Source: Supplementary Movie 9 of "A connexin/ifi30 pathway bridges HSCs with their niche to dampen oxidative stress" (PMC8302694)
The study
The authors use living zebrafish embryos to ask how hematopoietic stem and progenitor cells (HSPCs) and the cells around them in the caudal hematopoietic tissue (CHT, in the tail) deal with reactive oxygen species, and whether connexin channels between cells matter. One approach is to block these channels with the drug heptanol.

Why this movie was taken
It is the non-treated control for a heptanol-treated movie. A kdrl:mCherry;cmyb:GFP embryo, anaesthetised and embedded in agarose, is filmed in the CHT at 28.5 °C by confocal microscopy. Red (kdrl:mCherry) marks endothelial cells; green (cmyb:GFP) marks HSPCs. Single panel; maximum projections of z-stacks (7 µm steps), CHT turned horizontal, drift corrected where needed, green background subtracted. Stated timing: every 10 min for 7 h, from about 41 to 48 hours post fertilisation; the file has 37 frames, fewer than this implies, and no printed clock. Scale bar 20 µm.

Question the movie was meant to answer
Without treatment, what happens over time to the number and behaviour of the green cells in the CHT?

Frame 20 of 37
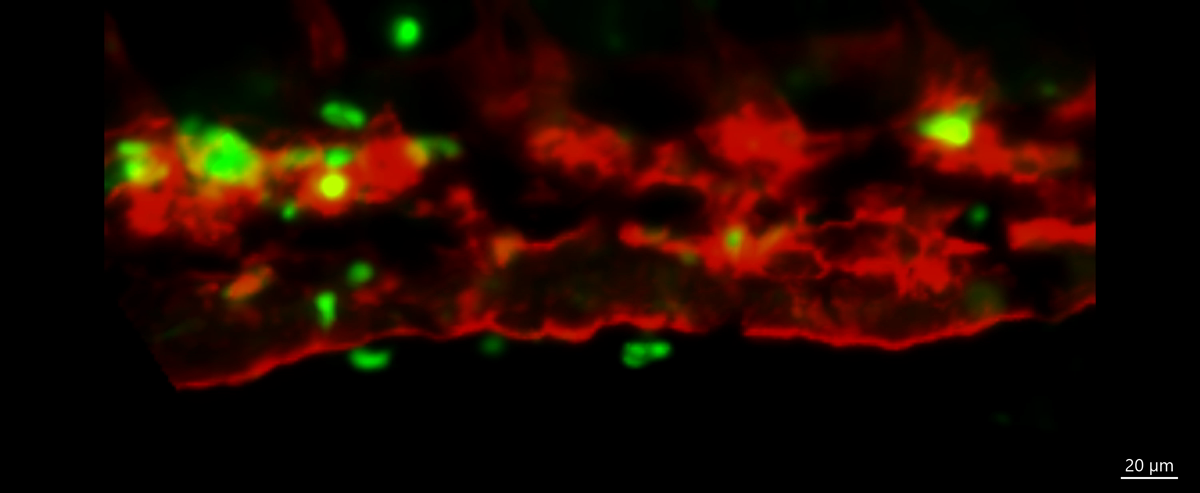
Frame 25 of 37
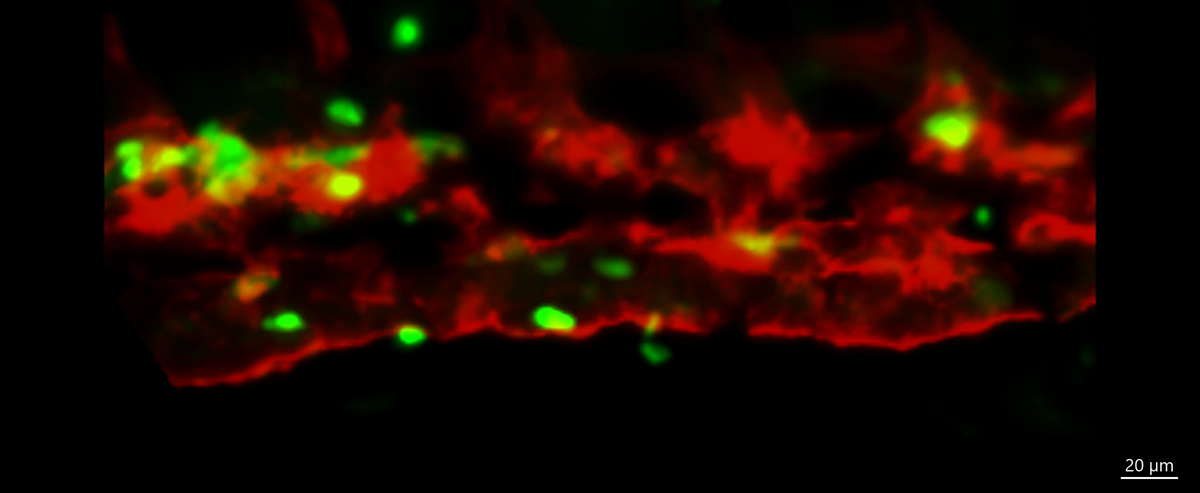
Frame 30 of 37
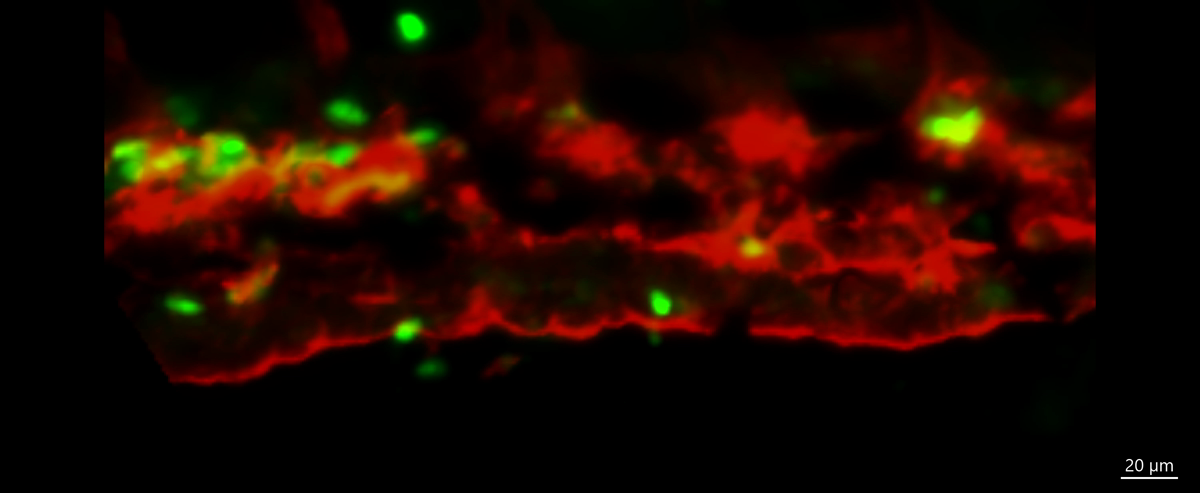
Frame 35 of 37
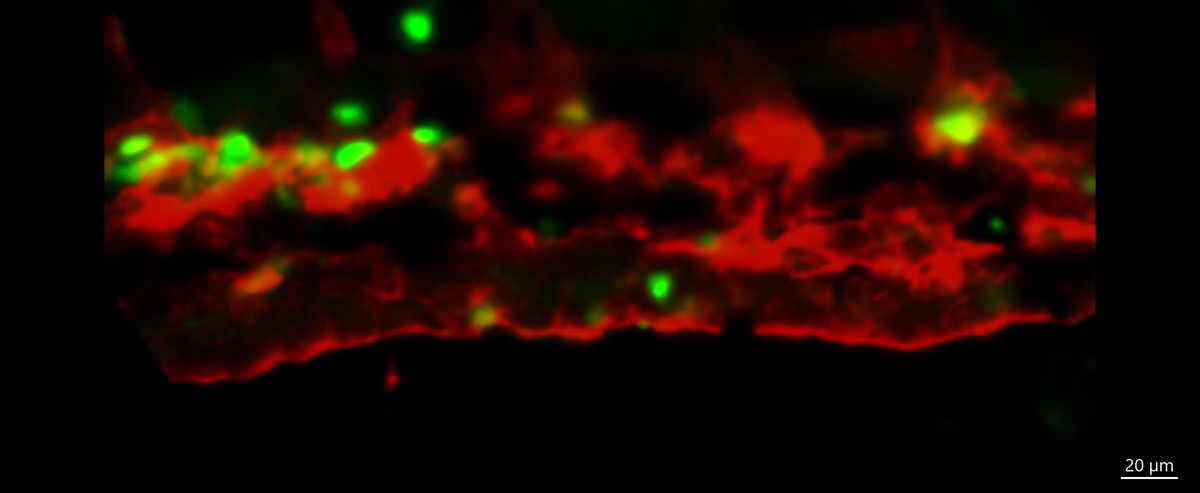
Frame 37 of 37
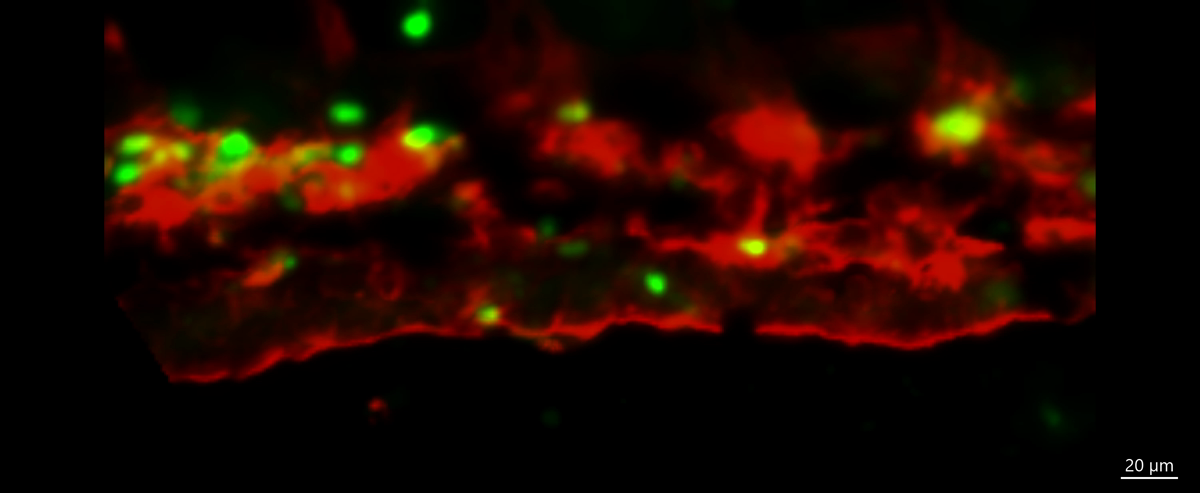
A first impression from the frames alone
Two cmyb:GFP cells appear to enter the vein from outside, and do it slowly. Seen: the first cell sends a process across the wall at frame 24, is an hourglass at 25, has most of its body on the luminal side by 26, and leaves almost no outer remnant by 29. The second sits across the wall line from frame 24 to about 30, then lies inside it. Both had spent many frames crawling or changing shape against the outside of the wall. Known: HSPCs reach this tissue mainly through the blood, and leukocytes usually cross vessel walls in minutes. Inference: with frames at least 10 min apart, these crossings last roughly 40-60 min or more, so the wall may resist strongly, or the cells may be probing it or lodging within it. An extravascular source of cmyb:GFP cells would complicate counts of niche occupancy in both control and heptanol movies. In a side-view projection, a cell could instead creep around the outer flank of the vein and only look luminal. A bright floor cell at frame 25 is another possible source of the first luminal body.

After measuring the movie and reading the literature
One green cell probably enters the tail vein
In one untreated fish, one crawling green cell that had sat for hours just outside the tail vein probably squeezed inward through its floor, but flattened images cannot prove it, and a second cell only sat on the wall.

The test that would decide this finding, sections through the vein wall in depth, cannot be run on the published movie, which is a flattened projection of planes 7 µm apart. What follows concerns one cell out of the two named, in one fish.

A round, lobed, reshaping green cell lies just below the floor of the caudal vein for the first 24 frames, with its centre 10-11 µm outside in frames 18-24. At frame 24 it sends a faint process to the wall. At frame 25 it is an hourglass, with a lobe in the wall, a narrow neck and a body outside. At frame 26 more than half of the local green is on the luminal side; by frame 29 almost none is outside. A thread through the wall shows again at frames 30-31. The inner body stays and drifts to 13 µm inside. The first reader's description of this cell holds.

Three measurements count against crossing. The outer cell lost about 60% of its green before anything appeared inside. A bright floor cell 36 µm away vanished at the critical frame. The wall's red shows no gap (all). Sparse planes could explain the first and edge-on projection the third. The lobe already in the wall at frame 25 argues against the floor cell. I put crossing at about 60%.

The second cell touches the wall, leaves, then sits on it from frame 24 to 30. The object slightly inside at frame 31 has one third of the brightness, so entry is not shown.

'Slow' is overstated: most of the first cell moved within one interval of about 10 min, and the 40-50 min is a trailing rear. Resistance of the wall is untested.

None of 3 other movies repeats it clearly. The heptanol movie has a lobed outer cell that never crosses. The control-morpholino movie has two ambiguous wall cells. The ifi30-morpholino movie was seen only as an overview. No rates can be compared.

Cell type is also untested. Absence of displayed red, lobed shape and crawling suggest a myeloid cell; another group notes possible cmyb signal in patrolling immune cells. The paper treats green cells as HSPCs and plots their number. Whether cells outside the vein were counted is not stated in what I read.

Entry of cells from tissue into vessels is known. This is probably one more case, absent from the source paper's text and Supplementary Fig. 15, and of modest interest. The raw stacks, stated to be deposited, would decide it.

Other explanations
1. The floor cell of frame 25 becomes the inner body while the outer cell leaves focus (about 0.22). For: floor cell (186k) gone at frame 26; outer cell dimmed early, as if defocusing. Against: at frame 25 a lobe in the wall was already joined to the outer cell while the floor cell was 36 µm away; the thread at frames 30-31; the same x.
2. Creep around the lateral flank, luminal only in projection (about 0.18). For: cannot be excluded without z; no gap in wall red. Against: the neck lies at the wall line and the thread persists, which suggests a constriction.
3. Drift or duplicate frames as the cause: rejected.
4. Cell 2 sits in an abluminal pocket, or a different, dimmer luminal cell appears at frame 31: likelier than entry.

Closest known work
Nearest opened: PMC13020419 (passages), sclerotomal cells directly enter the vascular lumen and become HSPCs; time-lapse of single-cell entry into the mouse aorta. Same: cells outside a vessel entering it. Differs: aorta, other source, other stage.
PMC11986847 (passages): HSC precursors may pass through the vein to enter circulation and reach the CHT; possible cmyb signal in patrolling immune cells at 48 hpf. Differs: precursors come from the aorta; fixed samples.
PMC9524573 (passages): HSPCs enter circulation and lodge in the CHT; no inward crossing in the passage read.
PMC7604347 and PMC8039384 (abstracts only): leukocyte migration and transendothelial crossing in general.
Left as new: one probable crossing of the ventral caudal vein floor by a cmyb:GFP+ cell of unknown type. My 10 or fewer keyword searches do not establish absence from print.

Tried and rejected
Splice, duplicate and drift artefacts: none found. Chance luminal blob over the outer cell: none in frames 2-24. A hole in the wall's red at the crossing: not found (window x 635-660); an edge-on projection could hide it. My script labelled x 610-630 as the site, but the cell is at about 652, so the third column is the relevant one. Repeat in heptanol: the lobed outer cell does not cross. A third outer cell (frames 30-34) climbs toward the wall and disappears at frames 35-36, fate unclear. Wall heights of cell 2 in frames 21-23 are unusable because the wall trace was missing or misplaced.

